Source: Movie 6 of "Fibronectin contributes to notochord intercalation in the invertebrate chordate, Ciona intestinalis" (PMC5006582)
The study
The authors clone the Fibronectin gene of Ciona, a tunicate, study its regulation, and use RNAi and CRISPR-Cas9 restricted to the notochord lineage to test what the protein does in the embryo.

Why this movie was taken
It follows notochord cells live in an embryo electroporated with a guide RNA against Fibronectin (U6>FNgRNA6), Cas9 driven by the Brachyury promoter (Brac>nls::Cas9::nls) and Brac>GFP. Green is GFP in notochord lineage cells that took up the reporter; in this embryo that is one side only, so unlabelled cells are not seen. This is the green channel alone; a companion movie adds the red membrane dye FM4-64. The caption calls it an optical section, though the general movie legend says confocal projections. One frame per minute; the printed clock runs from 0 to 3 h. Scale bar 50 µm. The small inset at top right shows the whole field. The embryo's orientation and exact stage at the start are not stated.

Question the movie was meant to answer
How do the labelled notochord cells change in shape, protrusions and position over time when Fibronectin is targeted?

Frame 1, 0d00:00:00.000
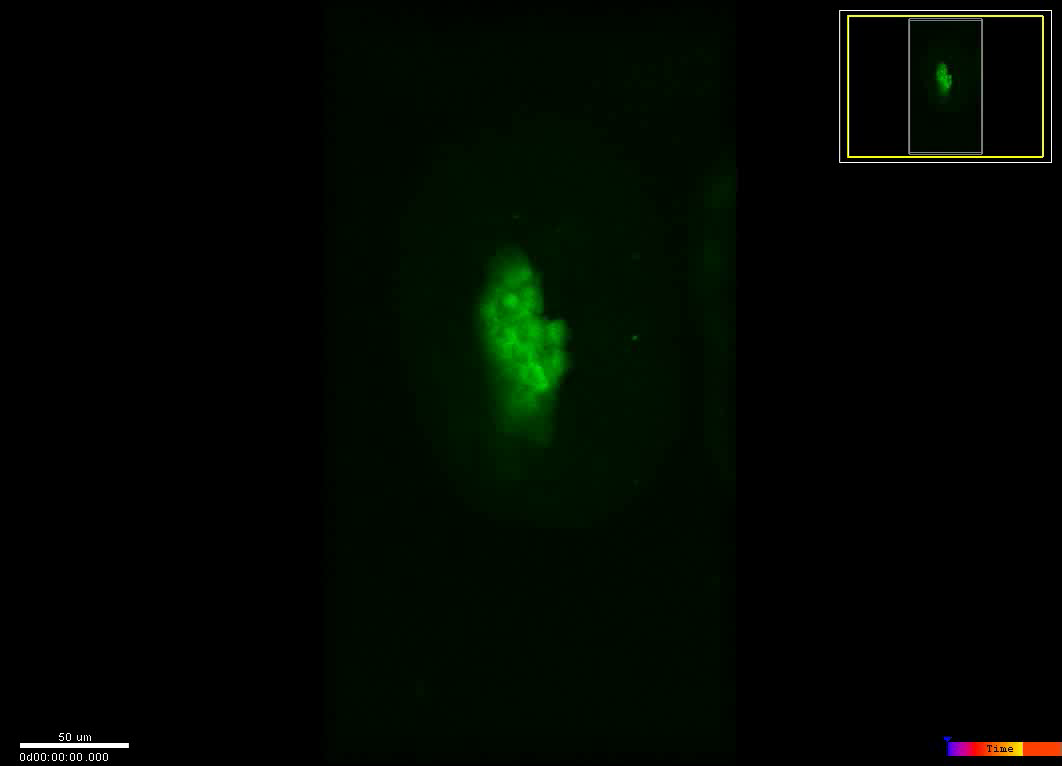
The Ciona notochord is a rod of just 40 cells that stiffens and lengthens the larval tail. In normal embryos, its precursors finish dividing and then send protrusions between their neighbours. They exchange places across the midline, turning a broad sheet into a single-file column of disc-shaped cells that later elongate (PMC4892338). This crawling needs traction and boundary cues, and Fibronectin, a secreted matrix protein bound by integrins, could supply them. Here Brachyury-driven Cas9 should cut the Fibronectin gene only in the notochord lineage. GFP marks cells that took up the reporter; it does not show that the gene was mutated or the protein lost. Because only one side is labelled, unseen partners could still secrete Fibronectin, so any defect may be partial.

At the start, the labelled cells form a compact cluster about 90 µm long and 40 µm wide, on one side of an oval embryo. Small rounded or polygonal cells are packed several abreast, with no single-file column, so these cells have probably not completed intercalation. A few bulge from the flank facing the embryo's middle, reaching roughly 10 µm beyond the centre of its outline in the companion membrane channel; they may already overlap unlabelled partners. No long protrusions are resolved, and the dimmer end probably lies out of focus. One frame cannot separate normal early packing from a defect.

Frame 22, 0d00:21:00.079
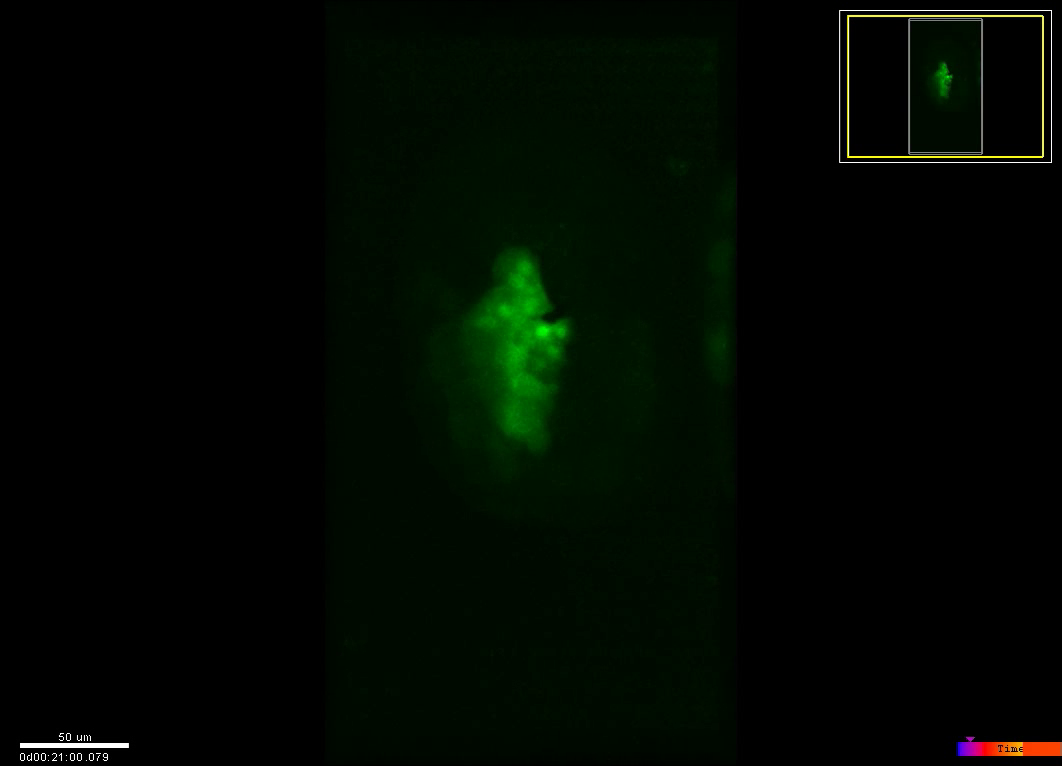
The labelled notochord cells are rearranging and changing shape, but the group is not yet extending: it stays near 90–95 µm long and several cells wide, with no single-file column. The cells bulging from one flank become more angular and distinct, and the cleft separating them from the neighbouring end of the cluster sharpens over the first 10 minutes or so. By 21 minutes a dark pocket has opened just behind them. Unlabelled notochord cells may be wedging in there, as mixing across the midline would predict, but loosening contacts or cells leaving the focal plane would look similar. On the opposite flank, the cluster draws out into a blunt shoulder.

The initially dim end grows clearer and brighter, probably as cells move into focus rather than from new GFP synthesis alone. Short, pointed edges suggest active protrusion, probably actin-driven, so motility is not obviously abolished. Without a control, slow convergence cannot be attributed to Fibronectin loss.

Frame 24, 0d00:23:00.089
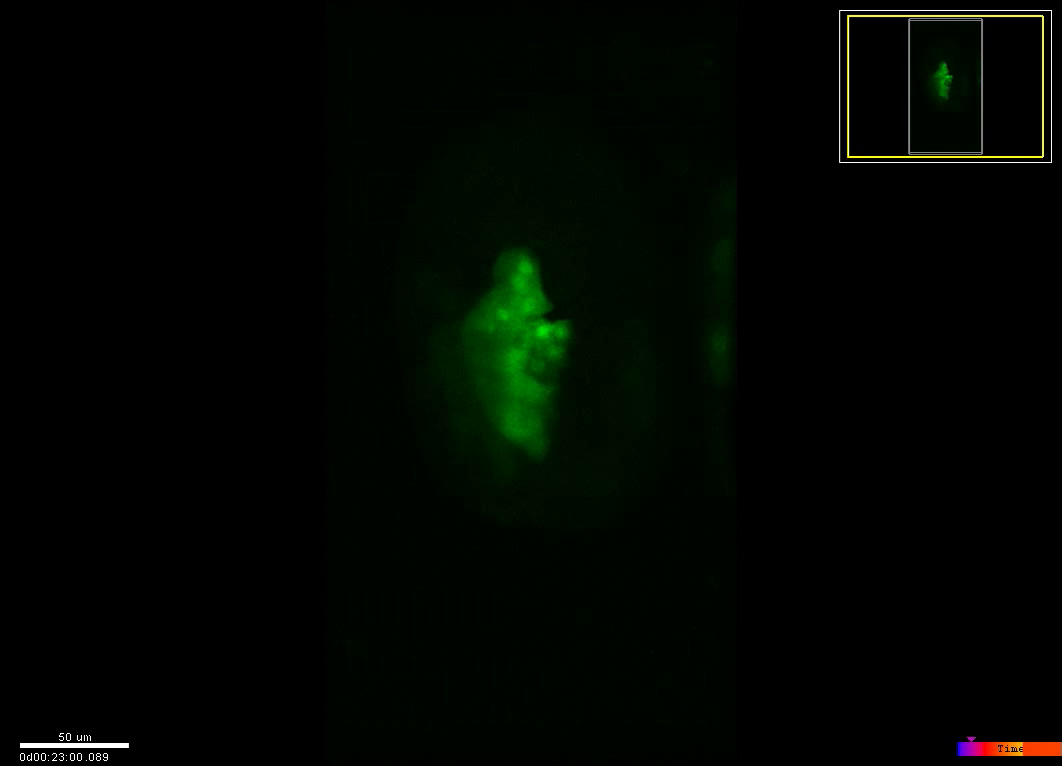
The labelled notochord cells barely rearrange over these two minutes. They remain several abreast, and the cleft beside the bulging cells stays open, though so short a time cannot show whether it is a lasting boundary. The far end of the cluster tapers to a slightly sharper tip, perhaps 2–3 µm further out. That could be an edge cell advancing or elongating, but so small a shift is not convincing evidence of axial extension.

On the flank opposite the bulge, the cluster gains a smoother outline below the shoulder. The flank's own GFP hardly changes, while the haze around the embryo falls by more than half within the same two minutes, so a change in recording probably uncovered labelled cells already there; neither crawling nor new GFP synthesis is needed to explain it. The dark pocket shows a faint rounded profile inside, so it is not simply an empty gap. A weakly labelled or out-of-focus cell may sit there, though unlabelled neighbours remain possible. Nothing here yet reveals an effect of targeting Fibronectin.

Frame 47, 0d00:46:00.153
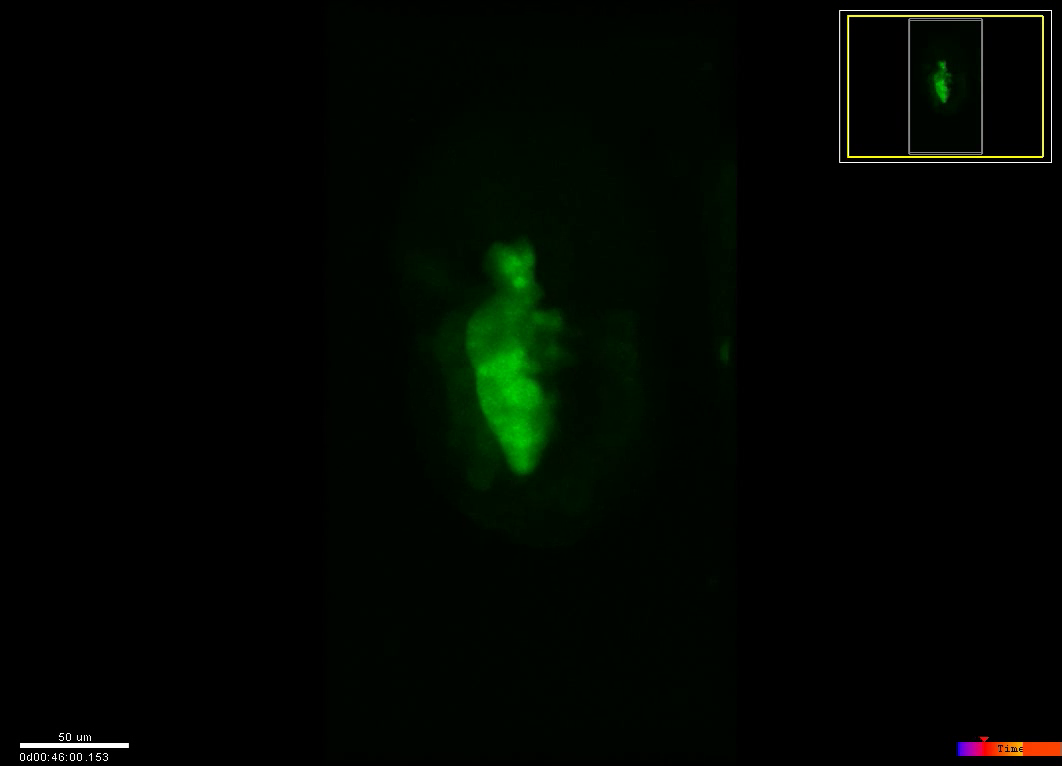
The labelled notochord group is now narrowing and lengthening modestly, from about 95 to 107 µm, as convergent extension would predict. It is still several cells wide, so no single-file column has formed, and slight tilting of the embryo could contribute to the gain. The tapered end, which points toward the developing tail, draws into a smooth, blunt cone. The adjoining flank gains a sharp, gently curved edge; the companion membrane channel shows a row of large cells, probably tail muscle, alongside it. In normal embryos, notochord cells lie flat against flanking tissue and protrude toward the other side (PMC4892338).

The trunk end behaves differently: by about 31–34 minutes its cells have rounded into a knob joined by a narrower neck, and it becomes two-lobed by 46. These cells may be loosening contacts, or unlabelled partners may be wedging between them. The bulging flank cells dim and break into small projections, probably while leaving focus, and the cleft beside them becomes shallow. The abrupt brightness step within the cluster probably reflects depth or uneven reporter levels, and does not map Fibronectin loss.

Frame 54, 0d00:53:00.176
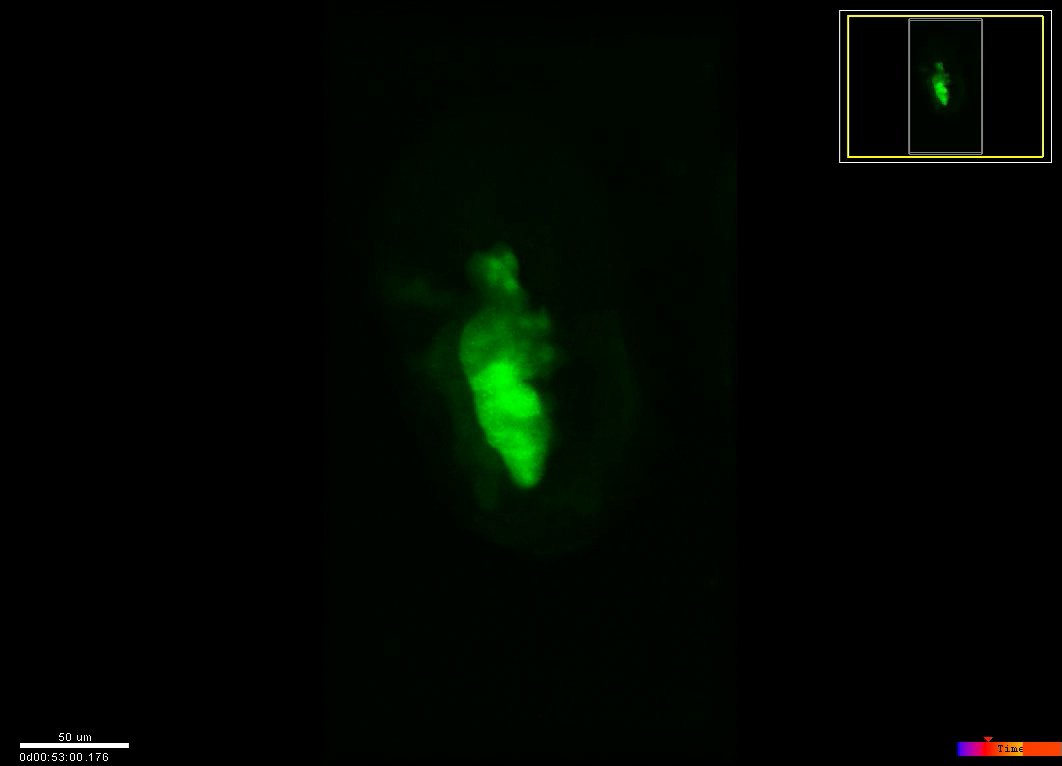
The labelled notochord group keeps lengthening slowly, from about 108 to 113 µm over seven minutes, while its broad middle stays several cells across. This is compatible with continued convergent extension, but the whole embryo tilts too, its trunk swinging sideways by about 10 µm, so some of the gain may be repositioning.

The cells of the tapered part stay tightly packed and move as a unit. Their outer edge, smooth at 46 minutes, becomes stepped by about 50, with individual cells bulging, so this border with the flanking tissue is not yet flat. GFP rises in these cells while the neighbouring broad part and the background hardly change. A general change in recording is therefore unlikely; reporter accumulation, or cells rising toward the focal plane, would fit.

At the other end, the two-lobed knob stays attached by a dim, narrow neck, so the cells have not separated. The flank projections resolve into two or three short lobes, probably blunt protrusions or small cell ends facing unlabelled neighbours. Motility and cohesion therefore persist, and no Fibronectin-specific defect can be identified yet.

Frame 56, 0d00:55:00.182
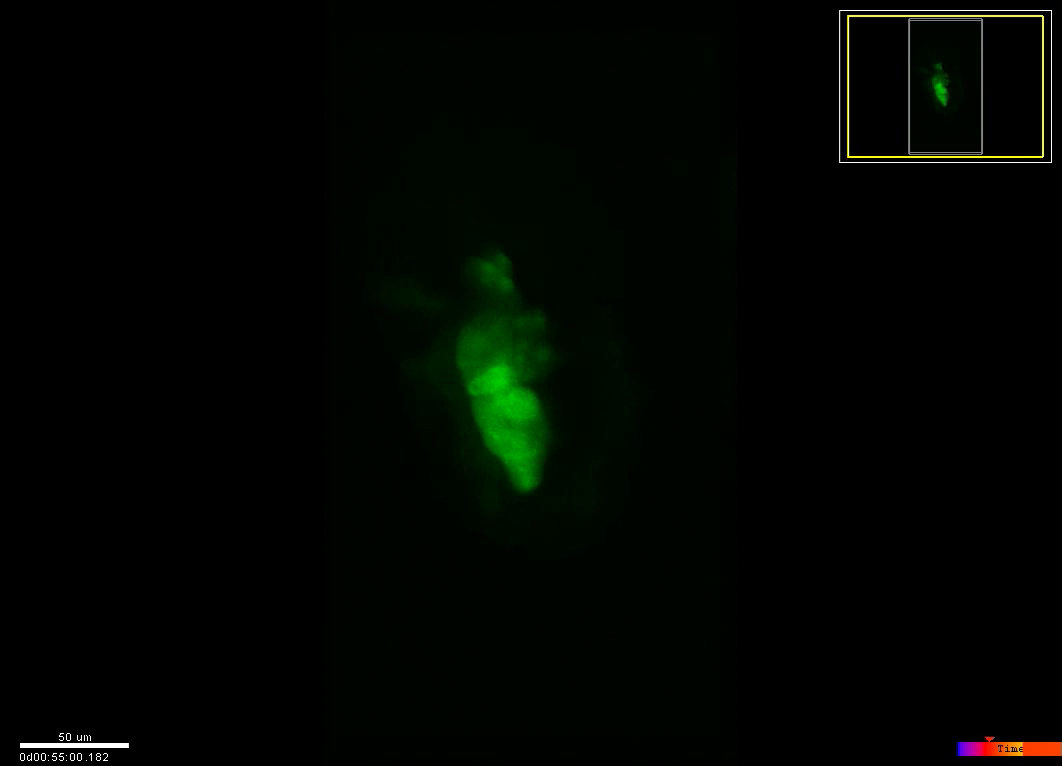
The labelled notochord cells keep their arrangement over these two minutes. The group stays about 110 µm long, and its small shift follows the whole embryo, whose trunk swings a further 4–5 µm in the companion membrane channel, so the rod precursor was carried along and did not extend.

Individual cells are easier to separate as the GFP signal drops. The cell at the brightness step now appears as an oblong wedge, perhaps 18 µm by 10 µm, lying across the group's long axis, with a rounder cell pressed against it. Such crosswise elongation is typical of intercalating notochord cells in normal embryos, so this cell may still be polarised, although its shape may only be better revealed. The step follows a cell edge, which fits cell-to-cell differences in reporter level or depth.

GFP falls in every cell and in the faint embryo background too, faster than protein turnover would allow, while the membrane dye keeps its level; GFP excitation or detection probably changed, not the cells or the focus. The drop therefore says nothing about whether reporter had been accumulating in the tapered part. The knob and flank lobes persist.

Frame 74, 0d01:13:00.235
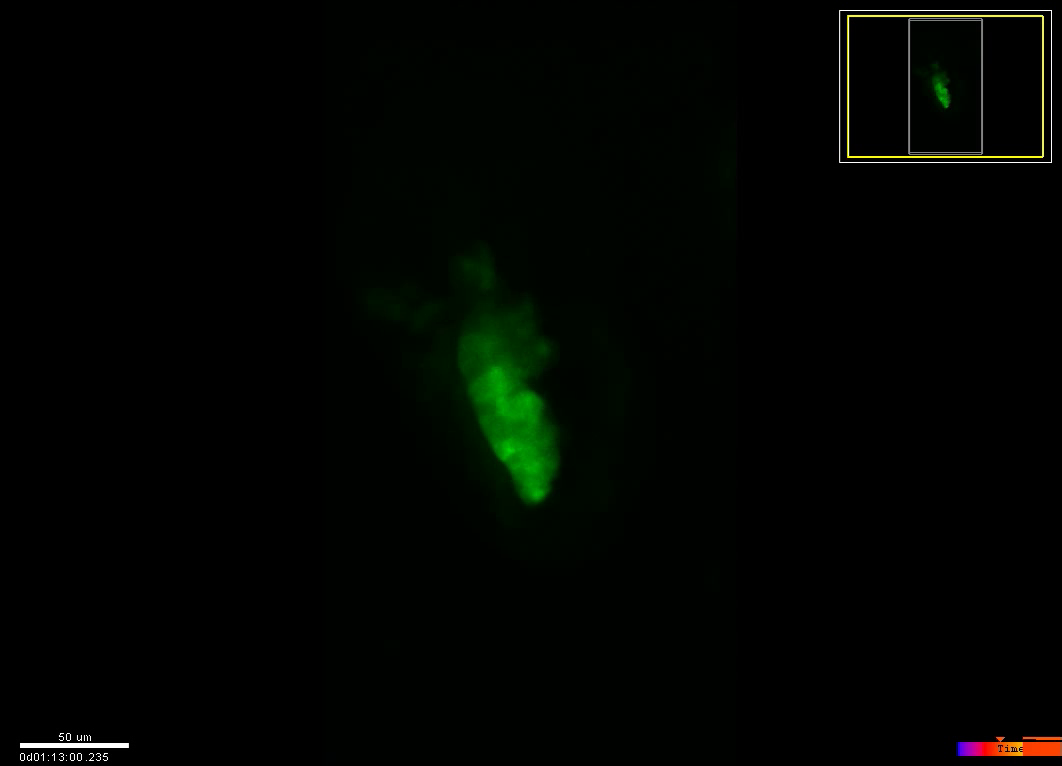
The labelled notochord group lengthens again, from about 112 to 121 µm over 18 minutes. Its two ends now move in opposite directions, which supports true axial extension more than the earlier whole-embryo shift. Convergence is less clear: the cells stay several abreast, and the tapered part becomes blunter and slightly wider. Either more cells have come into view there, or the tissue is thinning in depth.

The cell at the brightness step changes most. From about 61 minutes its crosswise wedge becomes less flattened, and by 73 it reaches along the axis with a pointed upper edge. It may be sliding past neighbours, so I cannot claim that it keeps a stable crosswise polarity. The cell beside it becomes more angular. Below the flank lobes the indentation deepens, perhaps around an unlabelled neighbour, while the lobes themselves sharpen into points, consistent with continuing protrusion.

The knob dims and loses its two-lobed outline, probably leaving focus. Without a control, the incomplete narrowing cannot be attributed to Fibronectin loss.

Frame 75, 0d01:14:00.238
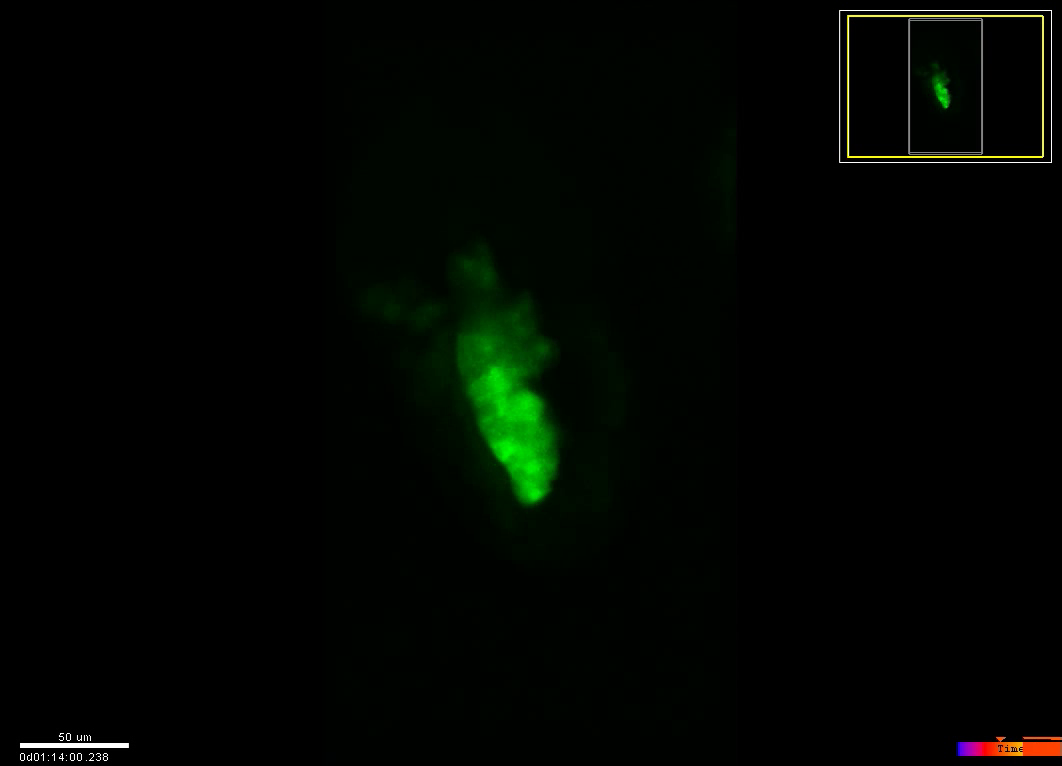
The labelled notochord cells hold their arrangement over this minute: the group stays about 120 µm long and several cells abreast, and its tapered tip shifts sideways by only 1–2 µm, too little to call migration. GFP rises sharply in every cell and also in the faint surrounding embryo. New reporter protein could not accumulate that fast or that uniformly, so illumination or detection probably changed.

The stronger signal helps test earlier readings. The cell at the brightness step keeps its pointed, axially directed edge, so that shape is not flicker in a single frame. The flank lobes and the indentation below them also persist. The knob is visible again on its dim neck, so its earlier fading was partly a matter of signal level, not only loss of focus.

Faint patches to the side of the neck, already present a minute ago, are clearer. They may be out-of-focus labelled notochord cells or leaky reporter expression in another tissue, such as mesenchyme; they cannot be read as cells that have detached.

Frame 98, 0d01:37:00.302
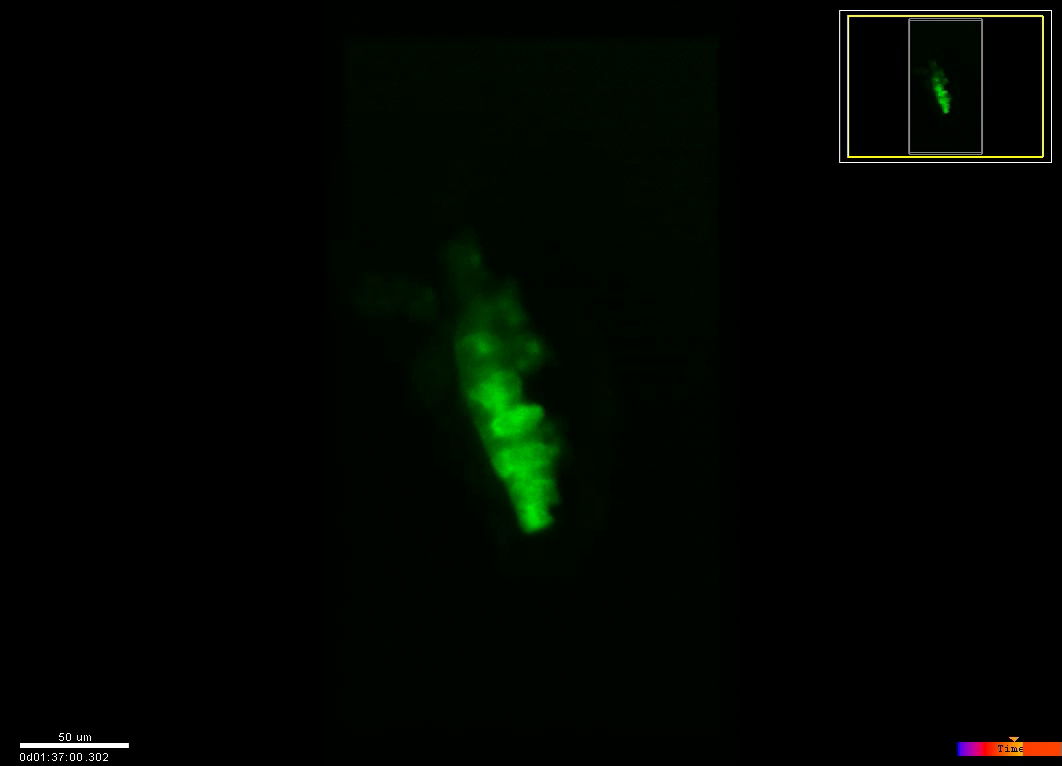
The labelled notochord cells now show the clearest sign of intercalation so far. Between about 18 and 26 minutes into the second hour, the smooth flank of the tapered part, on the same side as the indentation, becomes serrated. The cells there now look like narrow, crosswise bars stacked along the axis. The cell bordering the indentation, rounded at 74 minutes, stretches into a spindle about 24 by 12 µm that projects past its neighbours. The opposite flank stays straight. In the companion membrane channel the straight edge lies against a row of large cells, probably tail muscle, while the toothed edge faces a GFP-free territory before the matching row on the other side. That territory probably holds the unlabelled half of the notochord, whose cells may fit between the teeth. Normal notochord cells show the same polarity, flat against flanking tissue and protruding toward the far side (PMC4892338).

The group also lengthens faster, from about 120 to 142 µm, with its ends moving apart and its tip narrowing, so convergence is clearer than I judged at 73 minutes. The knob, which lies within the trunk, remains dim, and the adjoining cells are still several abreast, so this end may lag or lie deeper. Polarised intercalation therefore persists, but neither Fibronectin loss nor its effect can be judged here.

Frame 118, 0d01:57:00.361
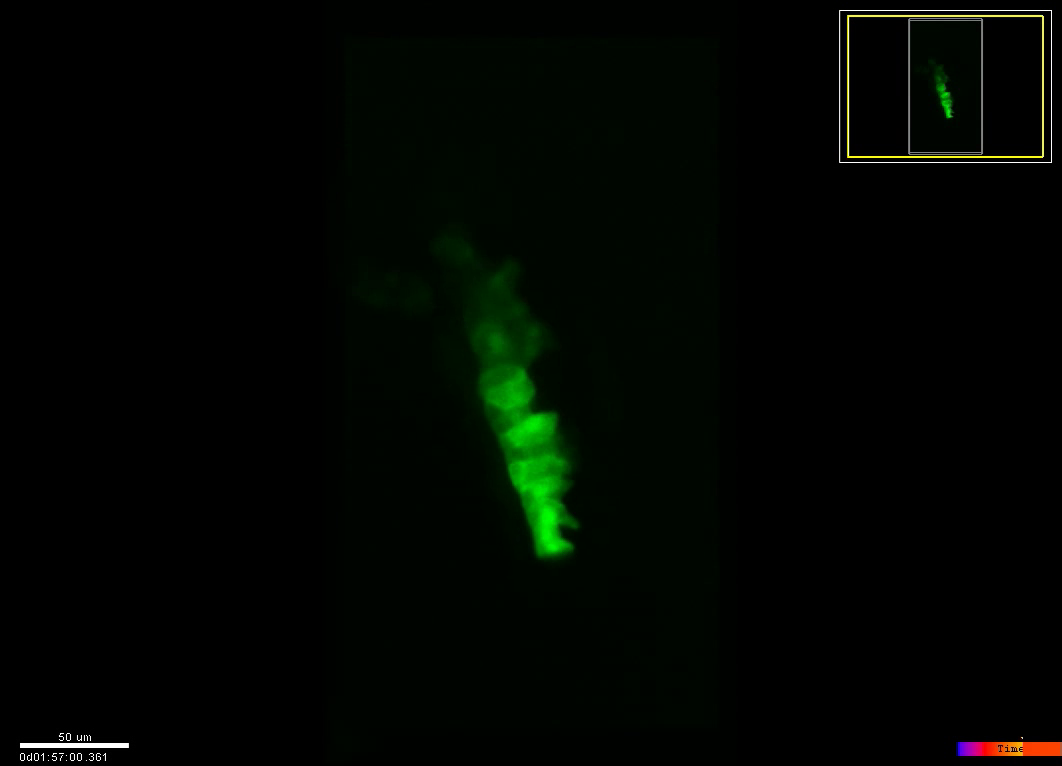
The labelled notochord cells keep intercalating, and the group lengthens from about 142 to 157 µm. Neighbours spread apart along the axis: the spindle-shaped cell's distance to the tapered tip grows by roughly 8 µm, and a dim band widens between it and the cell on its knob side. Extension therefore involves rearrangement within the rod as well as repositioning of the embryo.

The spindle becomes a wedge by about 107–111 minutes, its broad, flat-edged end on the toothed side and its narrow end toward the straight flank. Its knob-side neighbour turns from rounded to faceted, spanning much of the local width. Near the tip, a small nick deepens into a cleft between two pointed cell ends. These shapes suit cells interdigitating with unlabelled partners, which probably occupy the cleft; the dim bands could also be weakly labelled or deeper cells.

The knob end remains dim, irregular and several cells abreast, so intercalation still looks uneven along the axis. Depth or normal regional timing could explain that as well as Fibronectin targeting.

